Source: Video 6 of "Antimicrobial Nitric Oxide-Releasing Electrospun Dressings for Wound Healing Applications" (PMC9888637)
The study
The authors make electrospun polycaprolactone (PCL)/gelatin membranes crosslinked with genipin, load them with a nitric oxide (NO) donor (N-diazeniumdiolate), and test them as possible wound dressings on bacteria and on human skin cells.

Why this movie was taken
It is part of an in vitro wound gap assay. Human HaCaT keratinocytes expressing GFP (green, marks the cells) were seeded in 2-well culture inserts; after 6 h the insert was removed, leaving a cell-free gap. The cells were grown in medium that had been exposed for 24 h to P75/NO membrane (75% PCL, 25% gelatin, NO-loaded), so they meet leachates, not the membrane. Sister movies show other membranes, with and without NO, and an untreated control. Single panel: a tall green fluorescence field with black borders at the sides. 10x objective, one image every 30 min over 16 h (33 frames). No scale bar or clock in the frames.

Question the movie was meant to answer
How do the cells and the gap between them behave over time in medium carrying P75/NO leachates?

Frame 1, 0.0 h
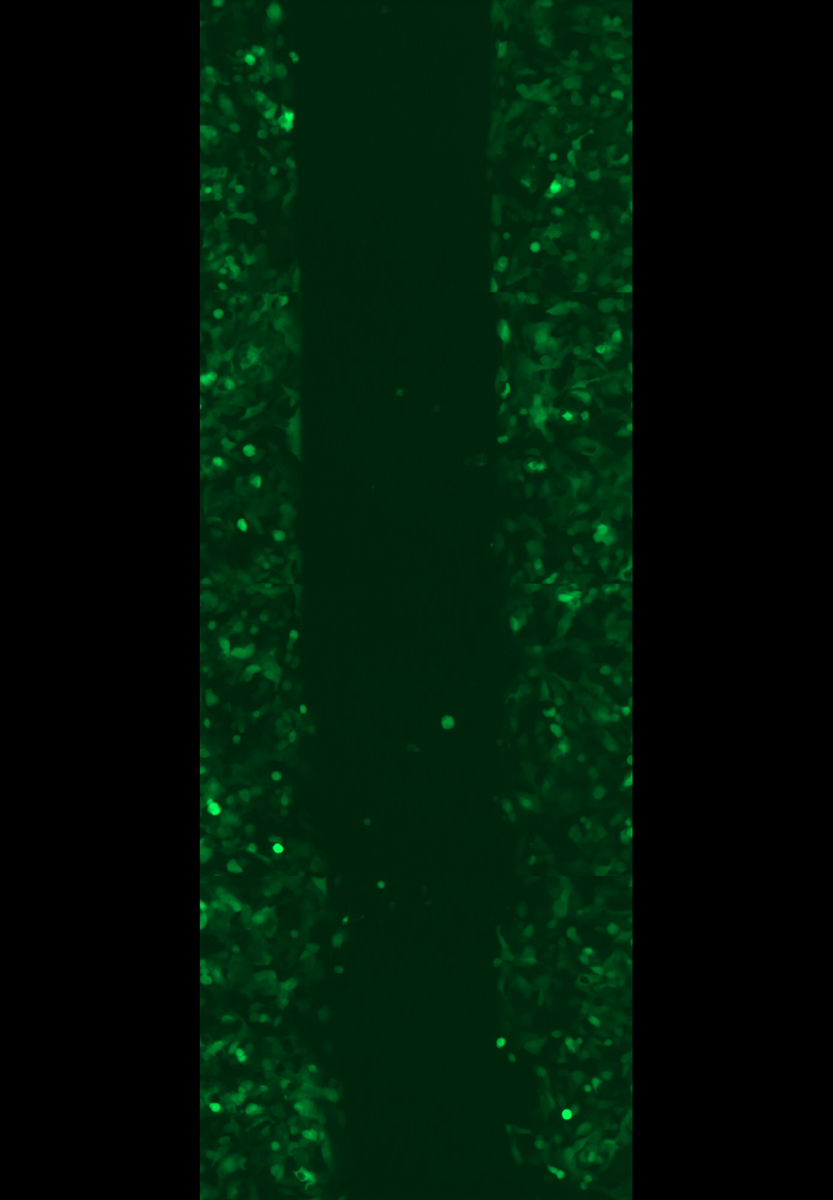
Two sheets of HaCaT keratinocytes face each other across a strip of bare substrate, the model's stand-in for a wound. In other work, keratinocytes at such a free edge lose contact inhibition on one side, push out Rac- and actin-driven lamellipodia, grip the matrix through integrins and pull their followers along through cadherin junctions. Because the insert was lifted rather than the layer scratched, the edge cells should be largely uninjured, so the main cue is open space. The experiment asks whether leachates from the P75/NO membrane, probably NO donor products plus traces of gelatin or genipin, leave this response intact. NO can promote keratinocyte migration at low doses and be toxic at high ones.

At this moment closure has not begun. The margins are fairly straight, and several edge cells lie flattened along the former insert wall, with no broad protrusions into the gap. Behind them the sheets are patchy: spread, angular cells sit among round, bright ones, which could be incompletely spread after only 6 h, mitotic or dying; one frame cannot tell. GFP varies between cells, so dim areas need not be empty. The few isolated round bodies in the gap are probably stray cells or fragments.

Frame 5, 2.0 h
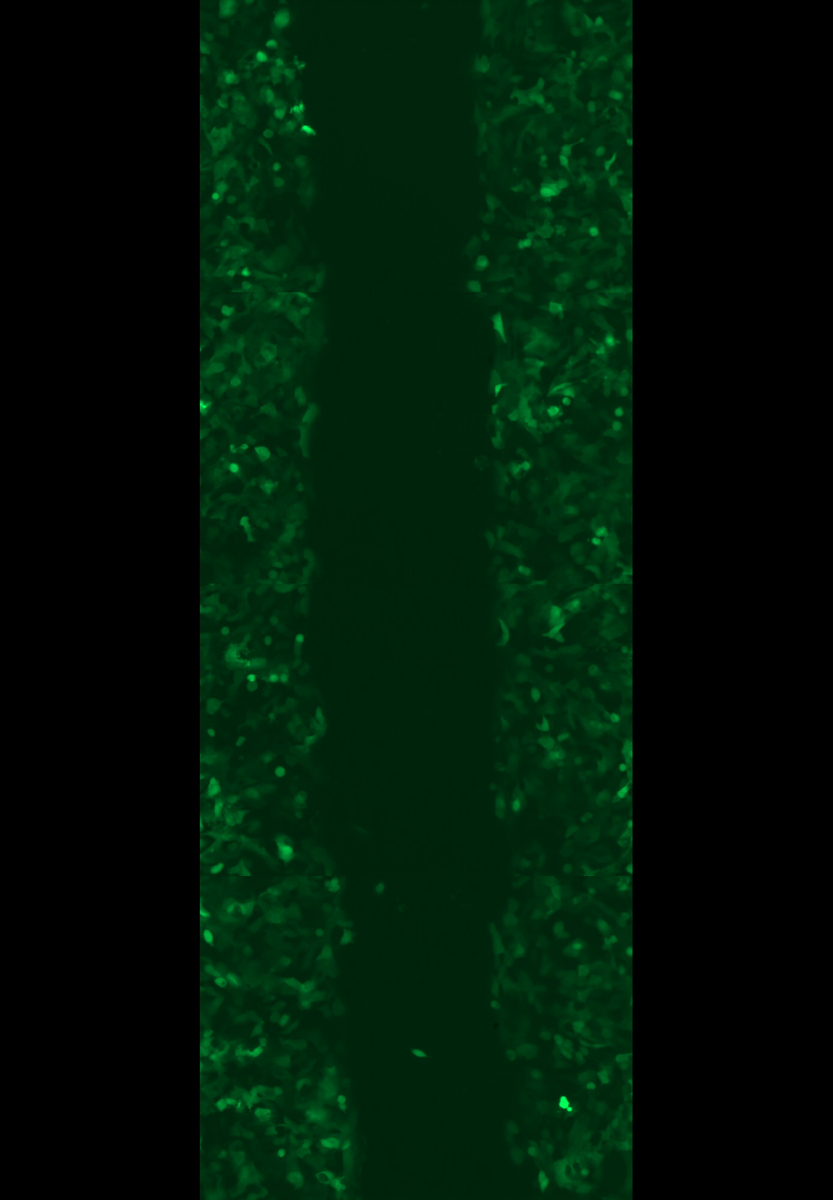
Both sheets have begun to advance within two hours, so the leachates have not blocked the start of migration. The gap is only about 13% narrower, and the pace is still building: cells barely move in the first half hour and travel several times faster by 2 h, as if the sheets need time to polarise toward the open space. The left margin moves inward along its whole length; the right moves less, most near the top and hardly at all at the bottom. Because the edges move toward each other, stage drift cannot explain it. Cells well behind the margins already travel about as fast as the edge, so the sheet moves as a cohesive body and not only by edge cells flattening. Actin protrusion and cadherin coupling probably drive this, but GFP shows only cell bodies.

A round cell in the upper right sheet becomes two touching bodies by 2 h, probably a division. At the left margin, an angular cell rounds up by 0.5 h, stays round to 1.5 h and is irregular by 2 h, consistent with mitosis, though no daughters are resolved.

Some bodies in the gap were unattached: the largest is gone by 0.5 h. Another, arrived by 1 h, looks elongated only at 2 h, too briefly to call spreading. Without the control, NO's effect on speed cannot be judged.

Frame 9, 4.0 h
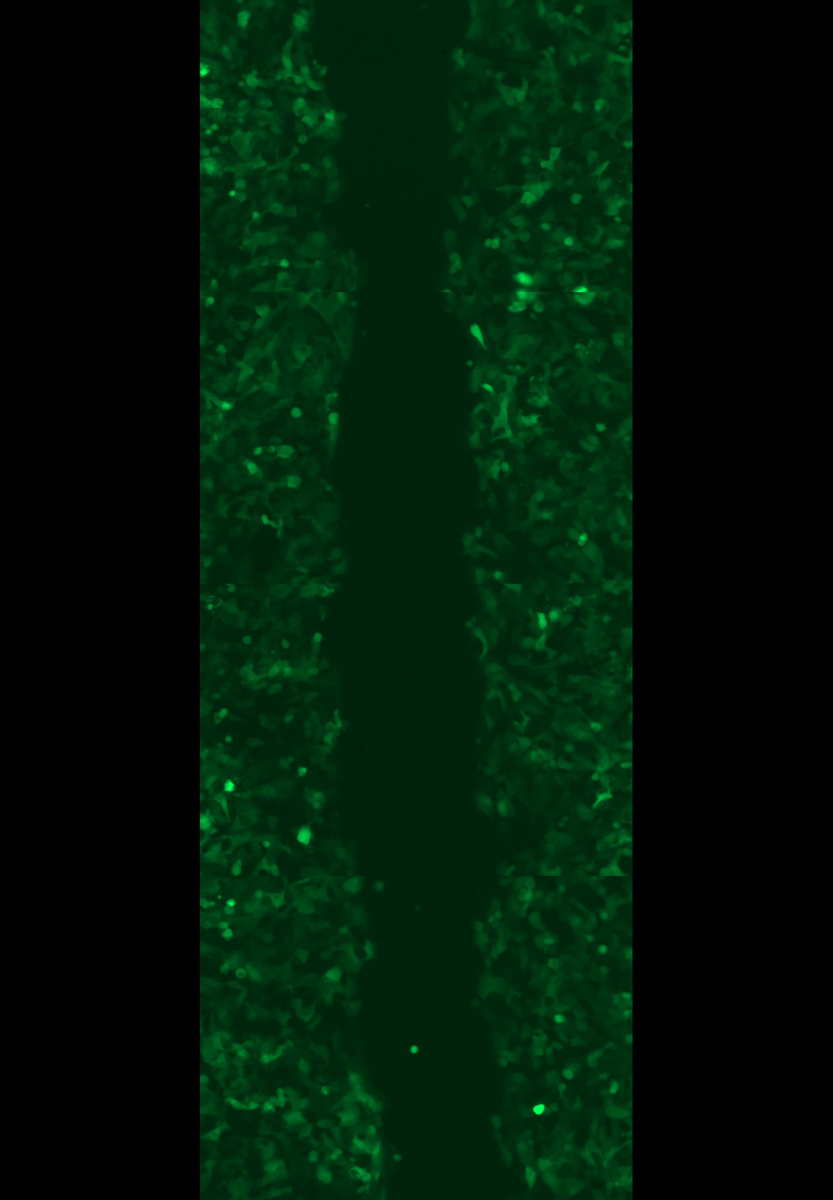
Both keratinocyte sheets are speeding up: the gap is about 25% narrower than at 2 h, closing at least one and a half times as fast as over the first two hours. The right sheet has caught up along most of its length. Cells well behind both margins move toward the gap about as fast as those at the front, and a wedge-shaped cell at the right front is carried forward with its long axis oblique to the direction of travel. This supports collective movement, in which followers probably crawl and are pulled through cadherin junctions, more than growth or thinning of the edge alone. The acceleration probably reflects more cells polarising toward the gap.

At the right margin, a round cell becomes two touching bodies by 3.0 h, probably a division. Deeper in that sheet, at least one cell breaks into dim specks by 3.5–4.0 h, consistent with apoptosis, but such isolated loss does not show leachate toxicity. Bright, blurred bodies appear abruptly in the right sheet at 3.5 h where no bright cell lay before, so they probably settled from the medium rather than arose by division.

The body in the gap is round again by 2.5 h and keeps shifting without spreading, so it is at best loosely attached.

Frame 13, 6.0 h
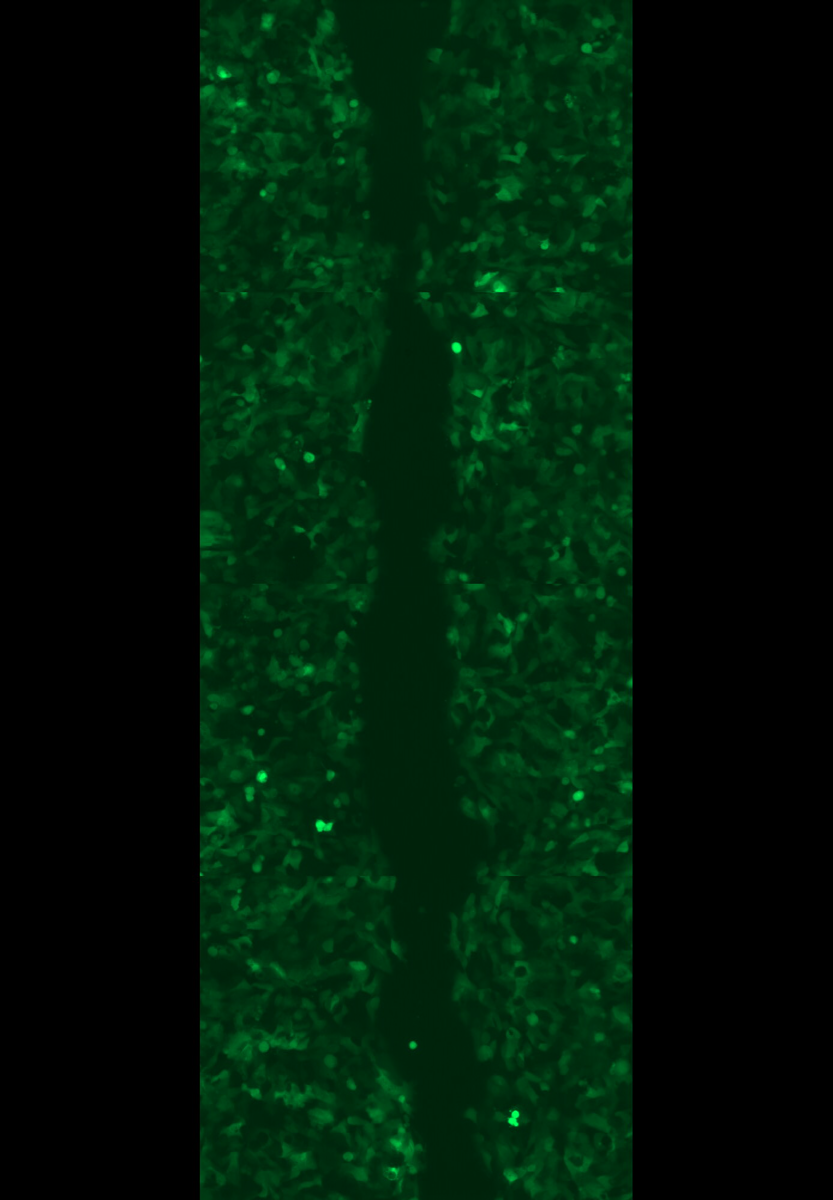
The two keratinocyte sheets keep accelerating, closing about 1.4 times as fast as over the previous two hours and narrowing the gap by about 45% since 4 h. Both contribute, the left front slightly more, and cells far behind the fronts keep pace with them. The fronts nearly meet in the upper part, where the gap was already narrow, but a dark strip still separates them. The coordinated speed suggests traction and cell-cell coupling hold up in the leachates, though only the control can show whether NO alters speed.

Some cells change shape in ways that division or death could explain. The wedge-shaped cell at the right front retracts and rounds by 6 h, consistent with mitotic entry or loss of adhesion. In the left sheet, a spread cell rounds by 5 h and becomes lobed by 6 h, which fits division or blebbing. A bright cell low in the right sheet is two round bodies by 5 h, but it was already a lobed clump between 0.5 and 3 h, so a dying or poorly attached cell is likelier there than a clean division.

The bright bodies that appeared in the right sheet at 3.5 h come into focus as two and begin to spread after 5 h, which fits cells that settled on the sheet and attached.

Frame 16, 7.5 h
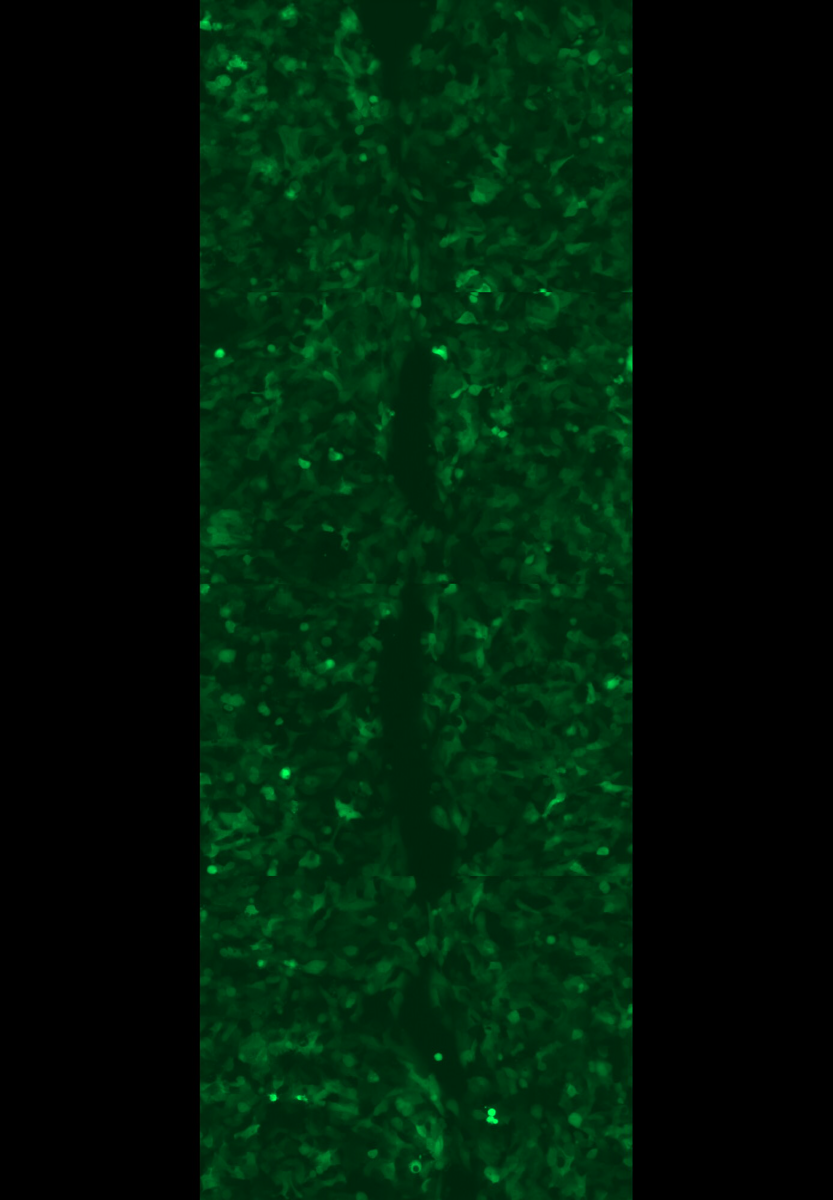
The two keratinocyte sheets have made their first contacts, turning one continuous gap into separate elongated openings. They join first where the gap was already narrow, in the upper part, with tips nearly touching at 6.5 h and joined by 7.0 h, then at points lower down by 7.5 h. The remaining openings are about half as wide as at 6 h, so the fronts kept roughly their earlier speed up to contact. At the upper junction, cells lie elongated along the seam without obvious overlap, which fits contact inhibition and new cadherin junctions replacing protrusion, though neither is visible here.

Division probably continues beside closure. Behind the right front, a cell rounds by 7.0 h and is two bodies by 7.5 h. Rounding alone is a poor guide, however. The former wedge-shaped cell stays round at 6.5 h, becomes lobed by 7.0 h and is an irregular, partly spread single body by 7.5 h, with no second daughter resolved. The lobed left-sheet cell has respread, also as one body, which argues against apoptosis but does not show division. The pair low in the right sheet remains compact and round; those cells may be dying or poorly attached.

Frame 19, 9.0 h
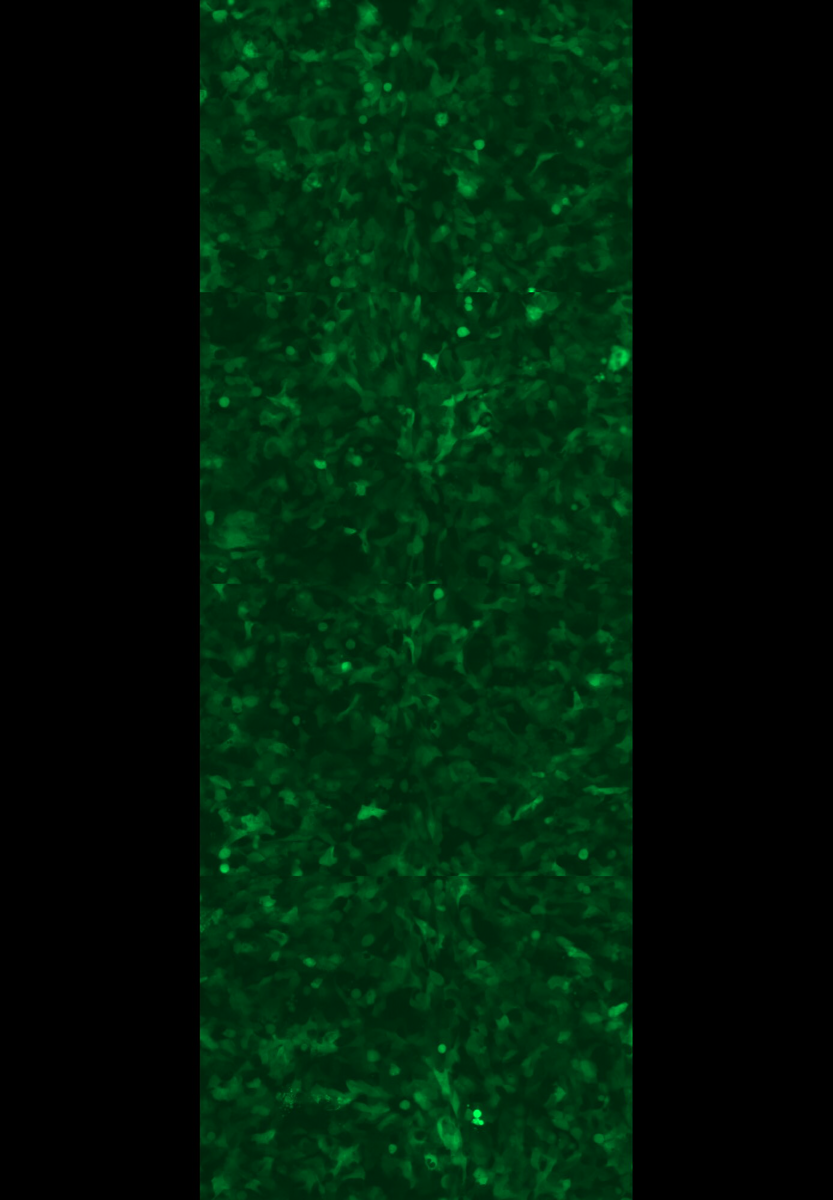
The two keratinocyte sheets have now joined along almost the whole gap, so cells in the P75/NO leachates can cover this space in about 9 h. The openings narrow by 8.0 h, are mostly slits by 8.5 h and are essentially gone by 9.0 h; the notch at the top edge closes last. They narrow mainly side to side, staying elongated rather than rounding, which favours crawling fronts over a dominant actin purse string, with some zipping at the ends. Beside the upper opening, left-margin cells advance until about 8.5 h, then slow as the sheets meet, consistent with contact inhibition. Elongated cells still mark the seam; GFP cannot show whether junctions are sealed.

Proliferation probably continues: the two bodies behind the right front flatten by 8.0 h, strengthening that division reading, and an angular cell nearby rounds by 8.5–9.0 h, possibly entering mitosis. The compact pair low in the right sheet still has not spread, further weakening division there.

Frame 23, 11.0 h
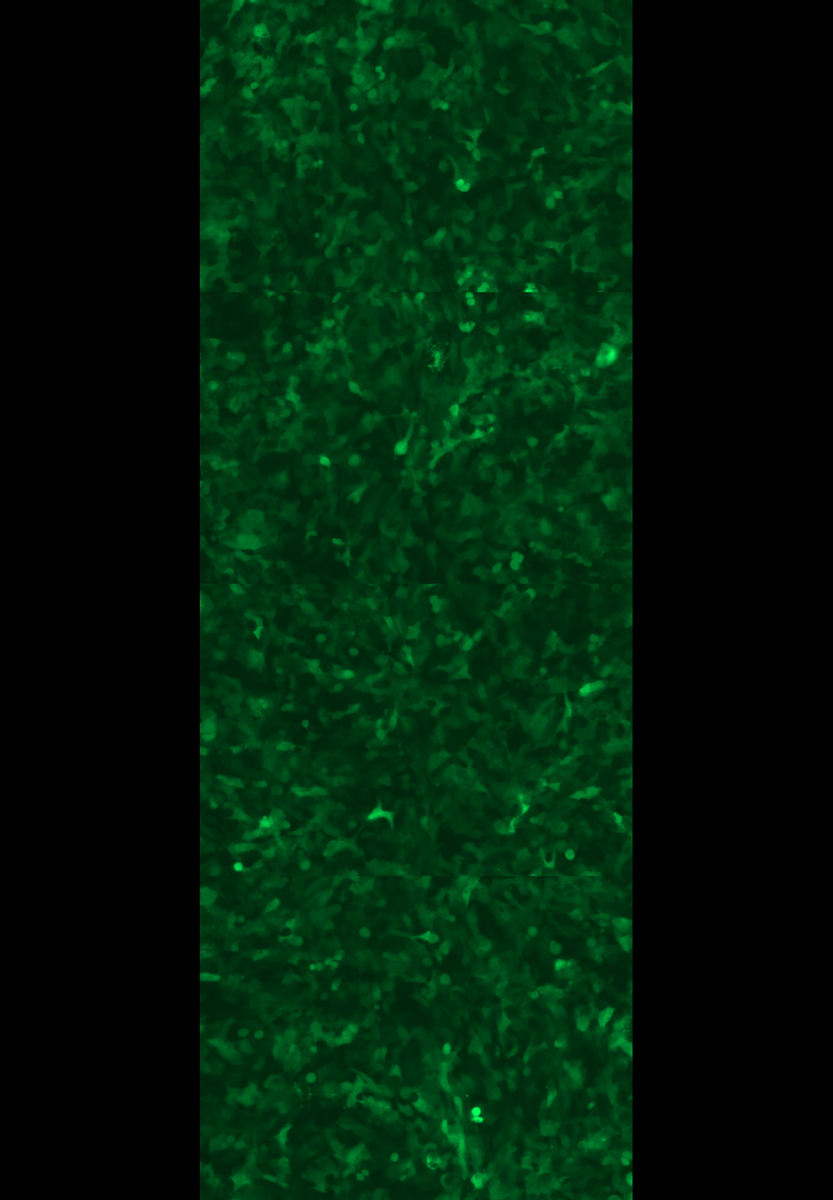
The keratinocytes have shifted from closing the gap to settling as one sheet, and the stop spreads outward from the seam. Cells beside the seam have almost halted by 9.5 h, while followers far back still creep inward, reaching a standstill only at about 10.5 h in the left sheet and 11 h in the right. Crowding and new junctions at the join probably halt the front first, and the compression then builds backward through the followers. From about 10 h, cells on either side of the seam even begin to edge back outward, on average by a small fraction of a cell width, as though the packed zone relaxes. A bright angular cell behind the former left front advances until 9.5 h, then mostly stays put while its arms reshape, so it has lost net direction but can still protrude. Elongated cells no longer mark much of the seam, though they persist in the upper-middle and low parts.

Turnover continues. Near the upper seam, the former wedge-shaped cell throws off specks at 9.5 h and breaks into dimming fragments by 10–11 h, consistent with apoptosis, so its earlier rounding was not a successful division. Its angular neighbour, round by 9.0–9.5 h, is two touching bodies by 10.0 h, probably a division; another right-sheet cell, round at 10.0 h, is two by 11.0 h. No hole opens nearby, so these leachates show no widespread toxicity here.

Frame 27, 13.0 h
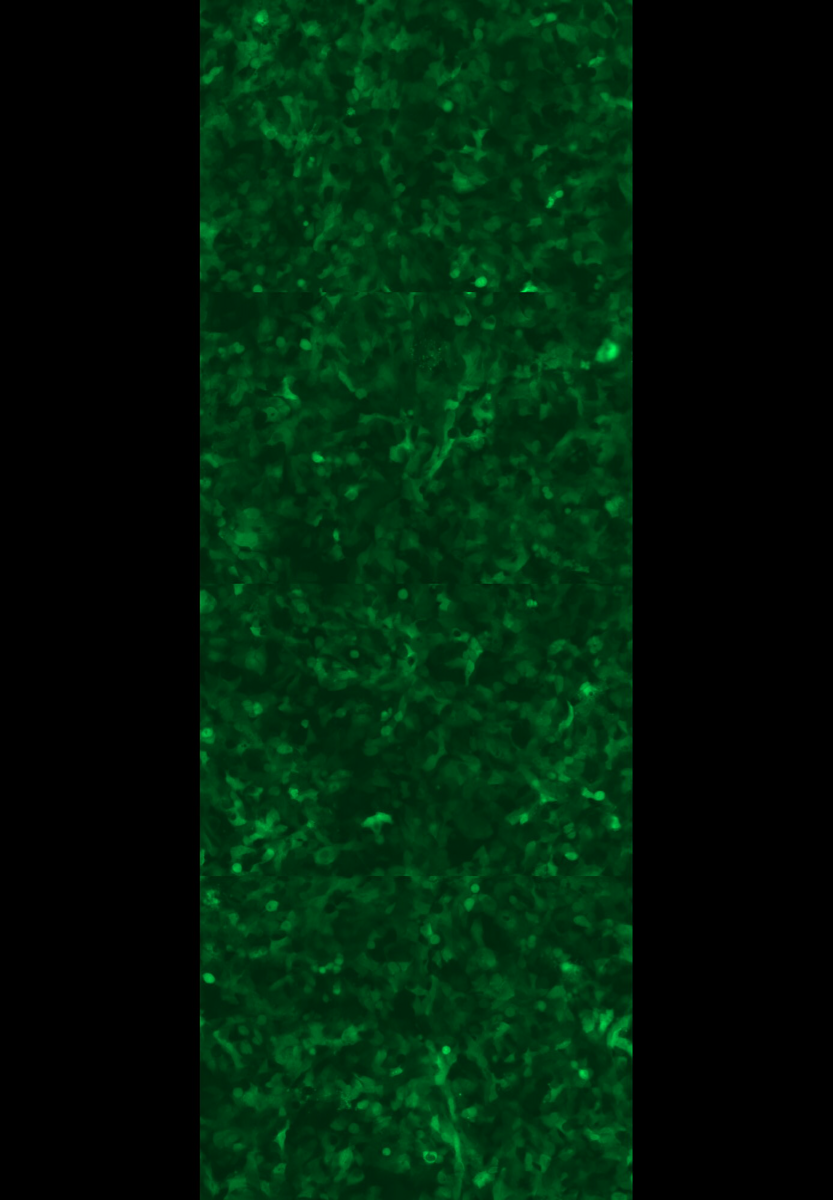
The keratinocytes now behave as a settled sheet: inward travel has stopped, and what remains is a slow outward drift on both sides, reaching the far followers by about 12 h and fading by 13 h. It returns only a few percent of the distance the fronts covered, so it probably reflects a compressed sheet relaxing rather than cells migrating away. The bright angular cell behind the former left front shifts slightly back and forth while remodelling its arms, and a teardrop cell near the middle of the seam becomes branched. Protrusion therefore continues without direction, probably because neighbours on all sides remove the free-edge cue. Elongated cells persist at the upper-middle and low seam, so rearrangement there is incomplete.

Division is clearer. In the right sheet, an angular cell rounds by 12.5 h and is two bodies by 13.0 h; another, round at 11.5 h, becomes two by 12.0 h that soon lose their rounded outline, probably by flattening. Meanwhile the apoptotic specks near the upper seam disperse without a hole opening. The compact pair low beside the seam dims at 12.5 h and is no longer distinct by 13 h, which fits death or detachment better than division. Turnover continues, with no sign of spreading toxicity.

